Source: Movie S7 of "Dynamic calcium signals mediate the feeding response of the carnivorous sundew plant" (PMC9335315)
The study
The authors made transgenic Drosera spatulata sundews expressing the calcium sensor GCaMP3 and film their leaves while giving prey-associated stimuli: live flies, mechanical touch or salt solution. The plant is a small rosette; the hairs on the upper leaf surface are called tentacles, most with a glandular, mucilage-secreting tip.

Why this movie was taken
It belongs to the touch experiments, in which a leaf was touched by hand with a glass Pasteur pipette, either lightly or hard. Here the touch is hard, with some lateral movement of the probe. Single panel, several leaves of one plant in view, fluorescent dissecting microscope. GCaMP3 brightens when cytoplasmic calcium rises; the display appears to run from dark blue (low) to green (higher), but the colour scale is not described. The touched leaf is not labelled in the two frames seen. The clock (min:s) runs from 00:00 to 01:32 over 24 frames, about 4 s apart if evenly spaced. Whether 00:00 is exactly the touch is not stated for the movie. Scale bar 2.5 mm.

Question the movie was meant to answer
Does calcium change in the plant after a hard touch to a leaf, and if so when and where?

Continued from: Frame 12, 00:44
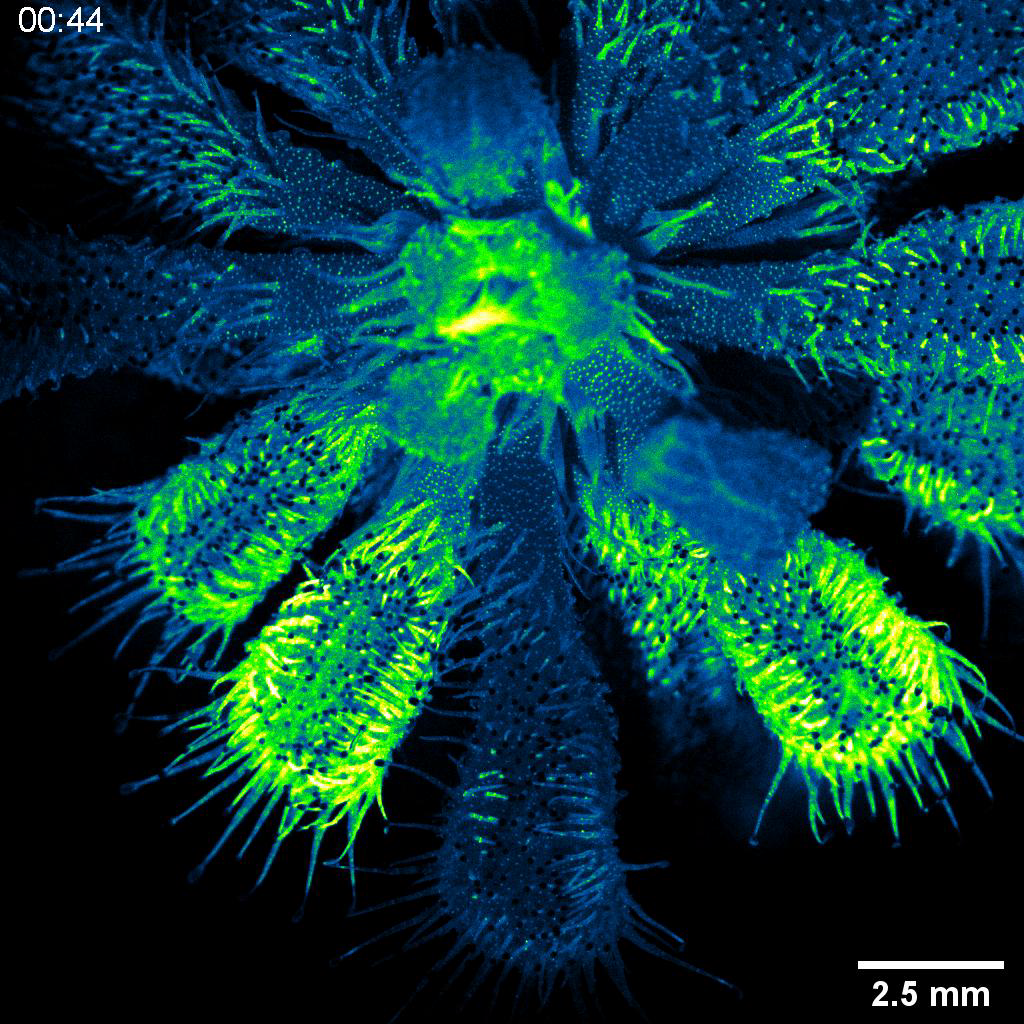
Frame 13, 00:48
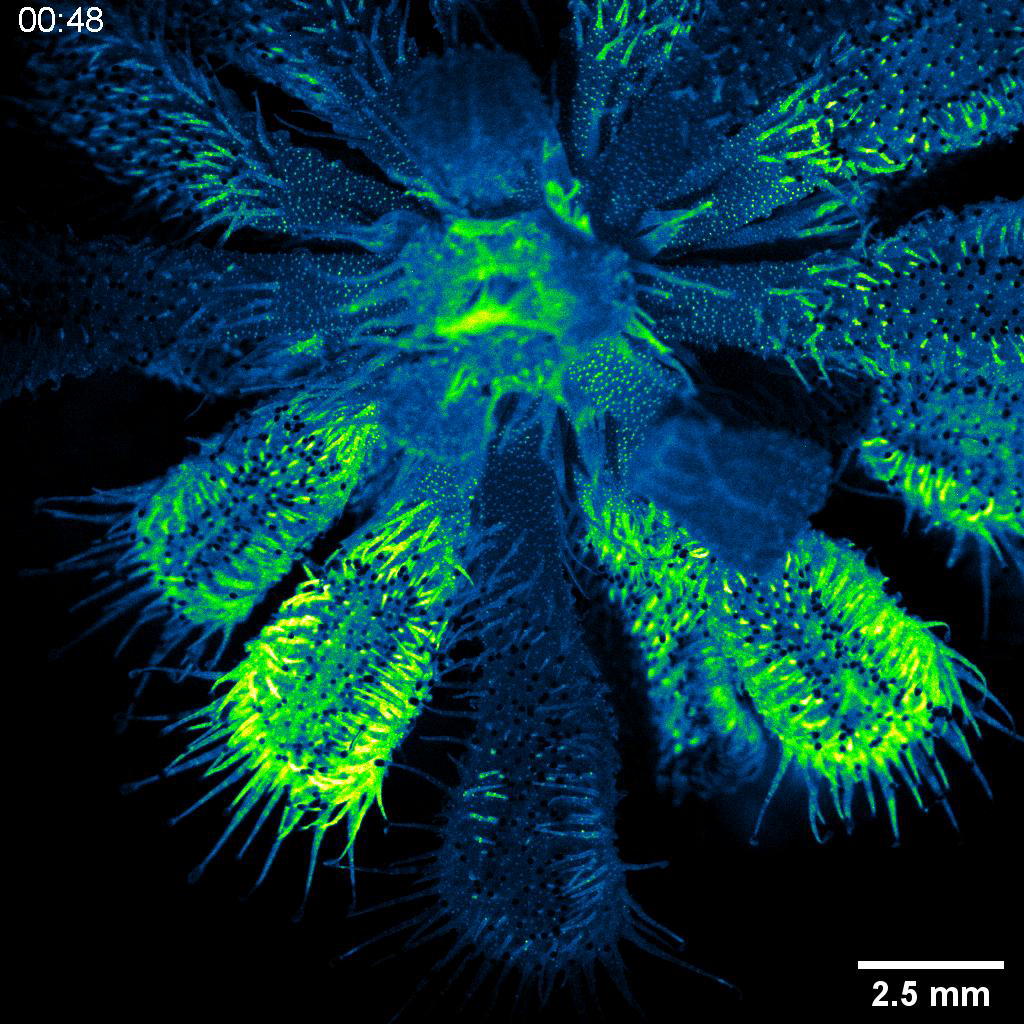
The plant is now mostly clearing calcium, with the last visible advance in the older leaf lying underneath. There the front runs the remaining distance, nearly 2 mm, in 4 s, roughly 0.5 mm/s, as tentacles and both blade margins brighten. The rim of the tip, almost dark until now, rises too, though more faintly than the rest, perhaps because it lies out of focus and partly shaded. The relay in this leaf is therefore late and earlier slow, but it reaches the end of the blade.

Recovery differs by tissue. The young leaves around the centre lose roughly half of their remaining signal within 4 s. In the leaves that filled earlier, mid-blade cells dim while marginal tissue and tentacle stalks stay bright. On a petiole near the furled leaf, surface dots, perhaps sessile glands, stay brighter than the cells around them. Pumps probably return calcium to the vacuole, ER and cell wall space faster in some cells, but later arrival could also explain the bright margins.

The centre keeps dimming, the touched leaf shows no second rise, and no tentacle visibly bends.

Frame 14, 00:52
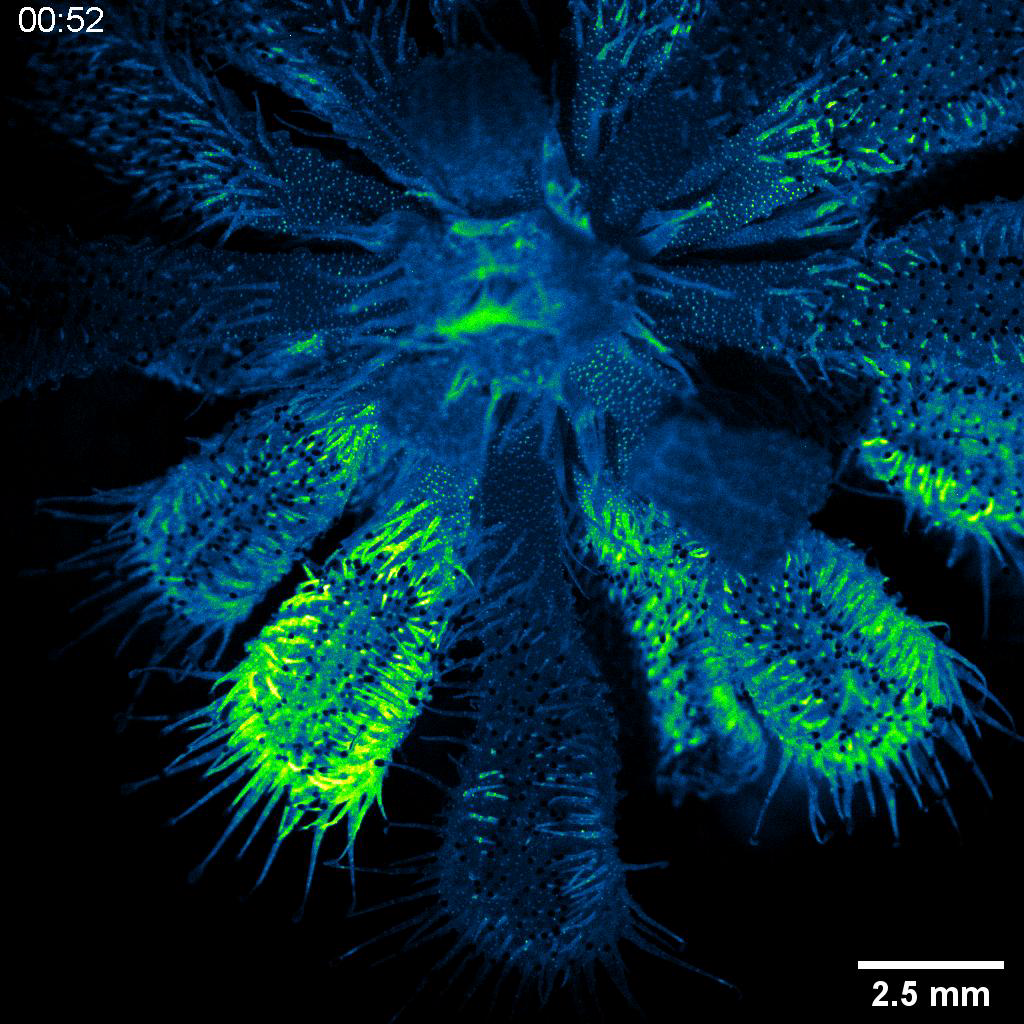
The plant is now almost entirely in calcium recovery. Only the older leaf underneath still gains a little: its outer blade and the faint rim of its tip brighten slightly more, so its response is complete to the tip and the wave has no tissue left to enter there.

Elsewhere GCaMP3 falls. The short leaf on the far side of the touched leaf's neighbour loses about a third of its raised signal within 4 s, whereas that neighbour, among the last to fill, loses only about 15% and stays brightest. This fits clearance following arrival order. Timing is not the whole story: the neighbour's basal tentacles, reached before its tip, stay bright while its mid-blade dims. Stalk cells therefore probably clear calcium more slowly, although overlapping stalks or higher sensor expression could exaggerate the contrast.

The centre shrinks toward a few bright patches, perhaps the fluorescence present before the touch. The furled leaf's vein-like lines also fade. No second wave starts, and no tentacle visibly bends.

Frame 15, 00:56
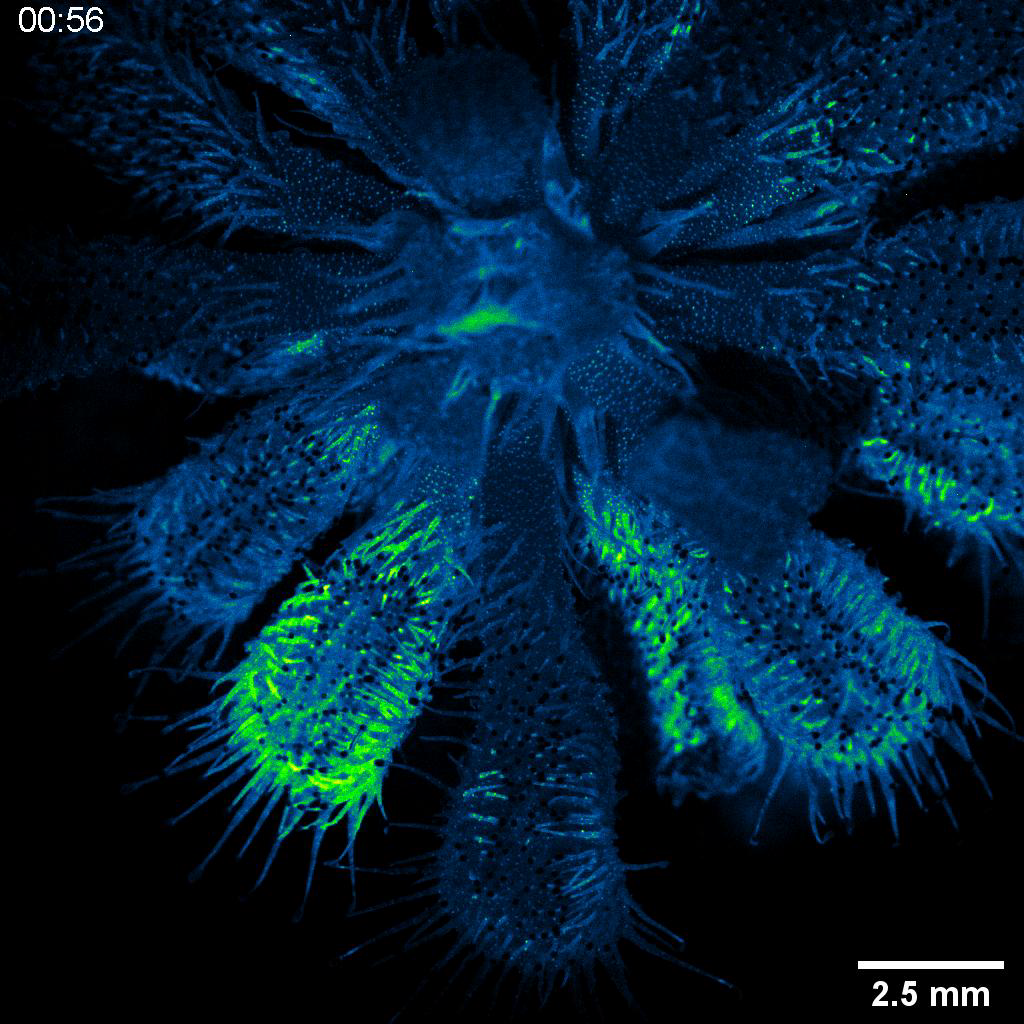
Calcium is now falling in every leaf that still held a raised signal except the older one underneath, and the wave shows no further advance. In that older leaf GCaMP3 stays strong toward the outer blade, and the tip rim holds its fainter rise unchanged. It clears slowly: its basal tentacles, lit by about 00:36–00:40, are still bright, while the leaf beyond the furled one, which filled by 00:40, loses about 40% of its remaining raised signal in these 4 s. Slow rise and slow decay together suggest weaker calcium transport in older tissue, though shading or sensor level could contribute.

The touched leaf's neighbour and the leaf at the far edge both lose blade-surface signal while their tentacle stalks stay bright, which supports slower clearance in stalk cells. At the centre, one bright wedge persists, now only slightly above its level before the touch, so most of it is probably baseline fluorescence with a remnant of the transient. No tentacle visibly bends.

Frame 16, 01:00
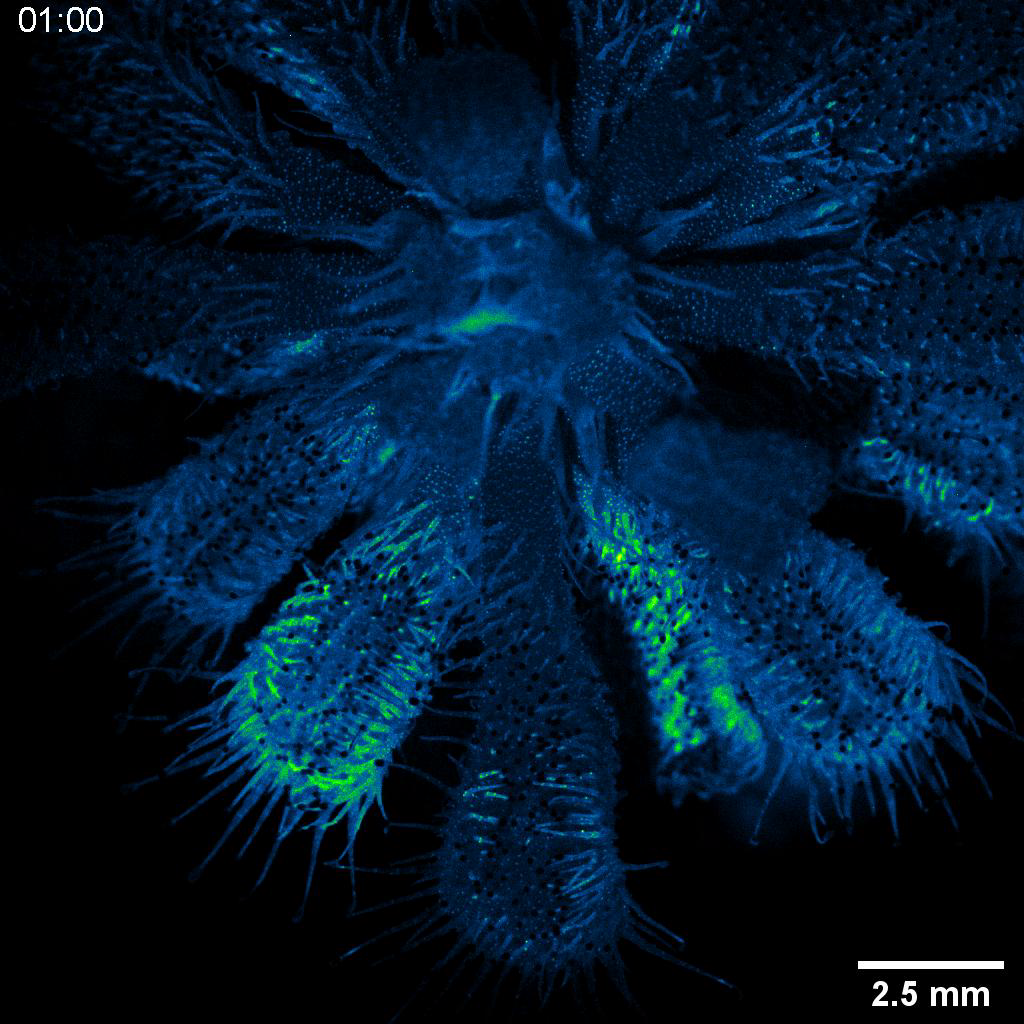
The plant keeps lowering its cytoplasmic calcium, and the wave neither restarts nor advances. In the touched leaf's neighbour, the blade surface between the stalks loses much of its GCaMP3 signal within 4 s, leaving individual stalks and the tip margin brightest. Its basal stalks now fade as well, while tissue near the tip stays bright, so stalks probably clear more slowly than blade cells but still roughly in order of arrival. The leaf beyond the furled one is far along in recovery, and the far-edge leaf keeps mainly a row of stalks along one margin.

The older leaf underneath barely dims, including the faint rim of its tip, which strengthens the case for slow clearance there. In the touched leaf, the bright stalk segments along the side less displaced by the touch keep fading and are now at or below their brightness before it, so their standing signal is not fixed fluorescence alone; some of it was probably calcium still being cleared after earlier stimulation. The central wedge is back to about its level before the touch. No tentacle visibly bends.

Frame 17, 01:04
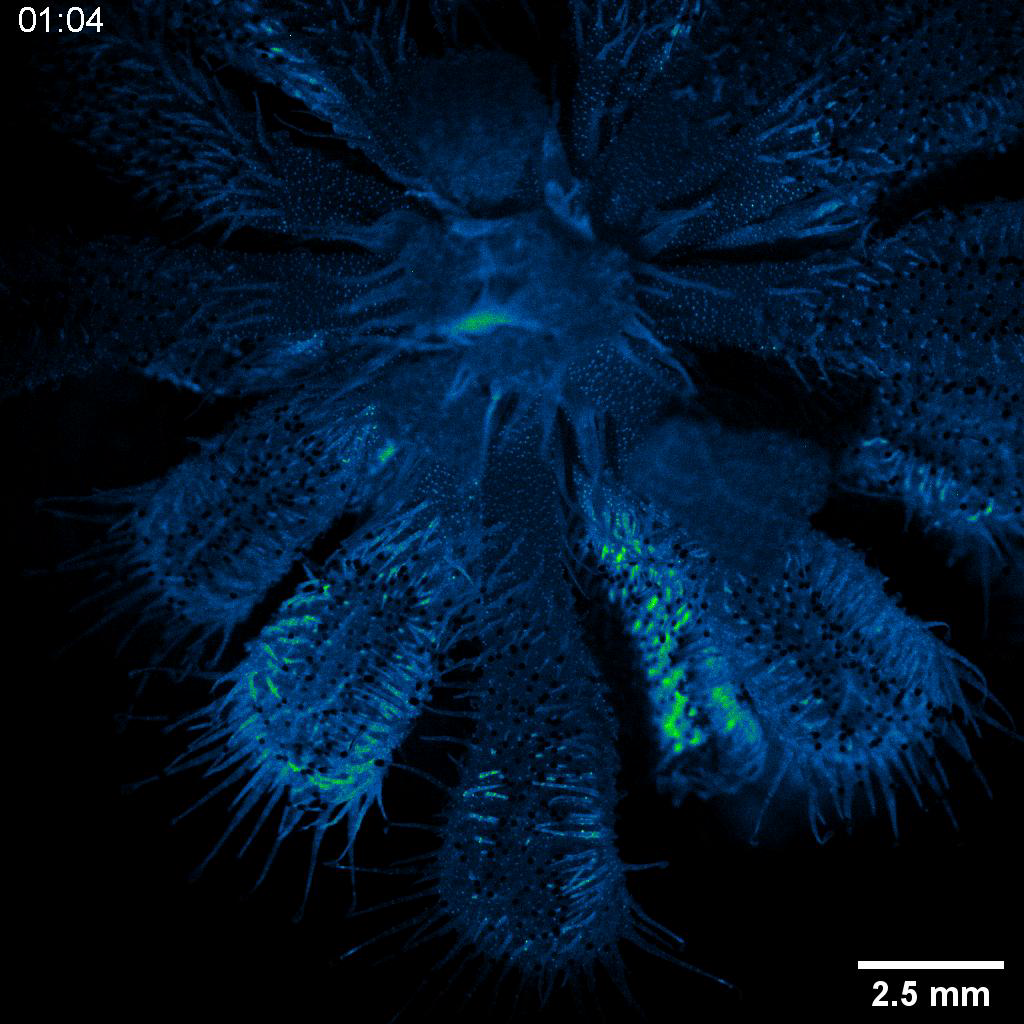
The last raised calcium is being cleared, now including the older leaf underneath, which fades from its base: its basal stalks and the blade between them lose GCaMP3 signal, while stalks and blade margin toward the tip stay bright. Late arrival explains part of its lingering signal, since its outer part was reached only at 00:48. Clearance is also slower: its basal region took about 22 s after lighting to lose half its rise, against about 15 s in the touched leaf's neighbour. Weaker pumping in this older leaf is one explanation; shading does not easily account for a slower time course.

The touched leaf's neighbour loses most of its tip signal, leaving a thin marginal arc and a few stalks along one side. The far-edge leaf's stalk row also dims sharply, so the stalks do recover, only later than blade cells. In the touched leaf, the original stalk segments along one side continue their slow decline, up to a third below their brightness before the touch, while the central wedge barely changes. No second wave starts, and no tentacle visibly bends.

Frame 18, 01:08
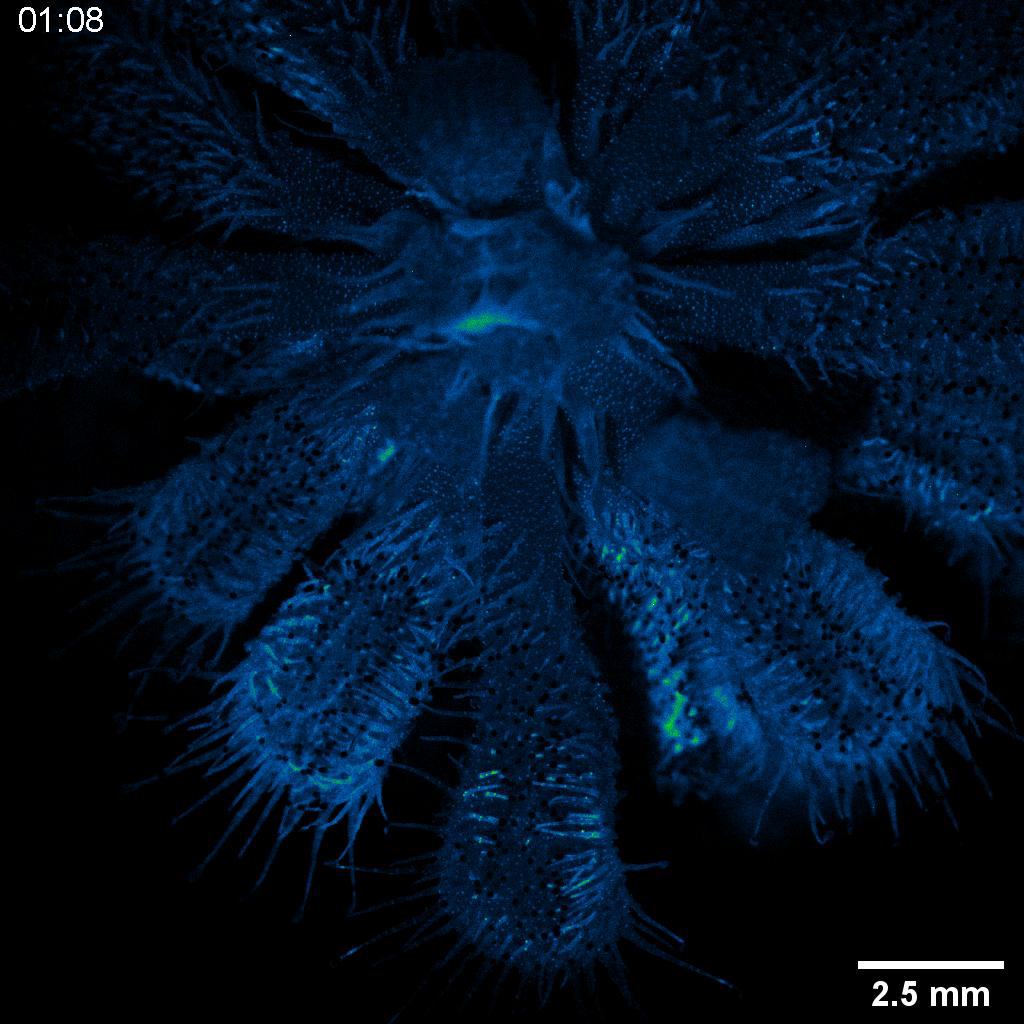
The plant is close to restoring resting calcium, and the main clearance is now in the older leaf underneath. GCaMP3 drops in most of its stalks and in the blade between them within 4 s, and the faint rim of its tip falls too. Its outer cells, reached last, stay brightest, but a small cluster of basal stalks, lit since about 00:36–00:40, also persists while mid-blade stalks fade. Arrival order therefore sets the broad pattern, but individual cells clear at different rates, probably through differences in pump activity, with sensor level possibly contributing.

The touched leaf's neighbour keeps only a faint marginal arc and a few weak stalks, and the far-edge stalk row is nearly gone. In the touched leaf, the bright segments along one side are levelling off below their brightness before the touch. On the side displaced most, a few stalks instead begin to brighten slightly, so these cells follow a course of their own rather than the plant-wide recovery. The central wedge holds. No tentacle visibly bends.

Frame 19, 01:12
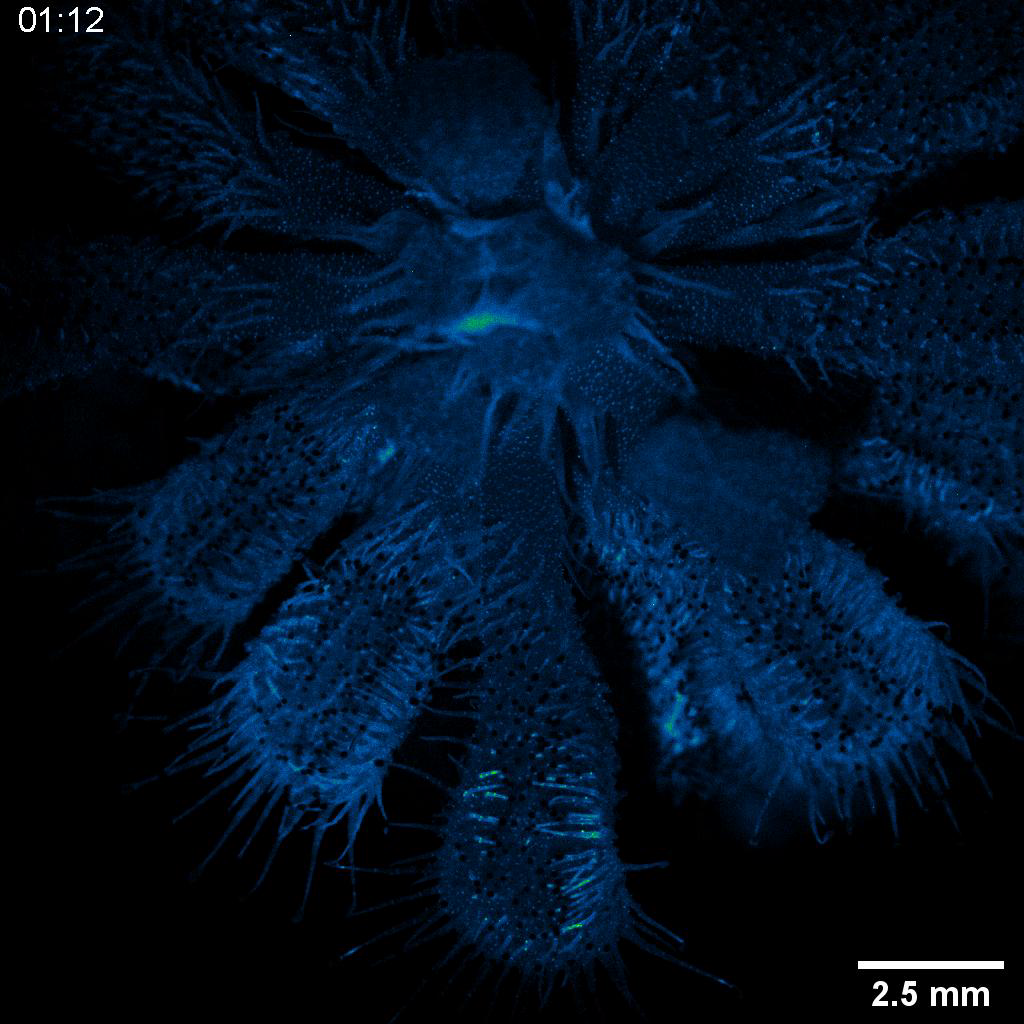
The plant has nearly finished restoring resting calcium, about a minute after the wave began. In the older leaf underneath, most remaining stalks and blade cells lose their raised GCaMP3 signal within 4 s. The basal cluster that outlasted its surroundings is almost gone, about 36 s after it lit, leaving one short, fading streak in the outer blade, where calcium arrived last. Even slow cells therefore recover, so their lag probably reflects slower pumping rather than lasting damage. The touched leaf's neighbour also loses its marginal arc and last bright stalks.

In the touched leaf, the stalks differ. Those along one side have settled below their brightness before the touch, by up to about a third, so part of their earlier signal was not permanent. On the side displaced most, one stalk near the tip now looks clearly brighter, without its neighbours or the blade following. This could be a local calcium rise in a disturbed tentacle, but one frame cannot establish it. The central wedge holds. No second wave starts, and no tentacle visibly bends.

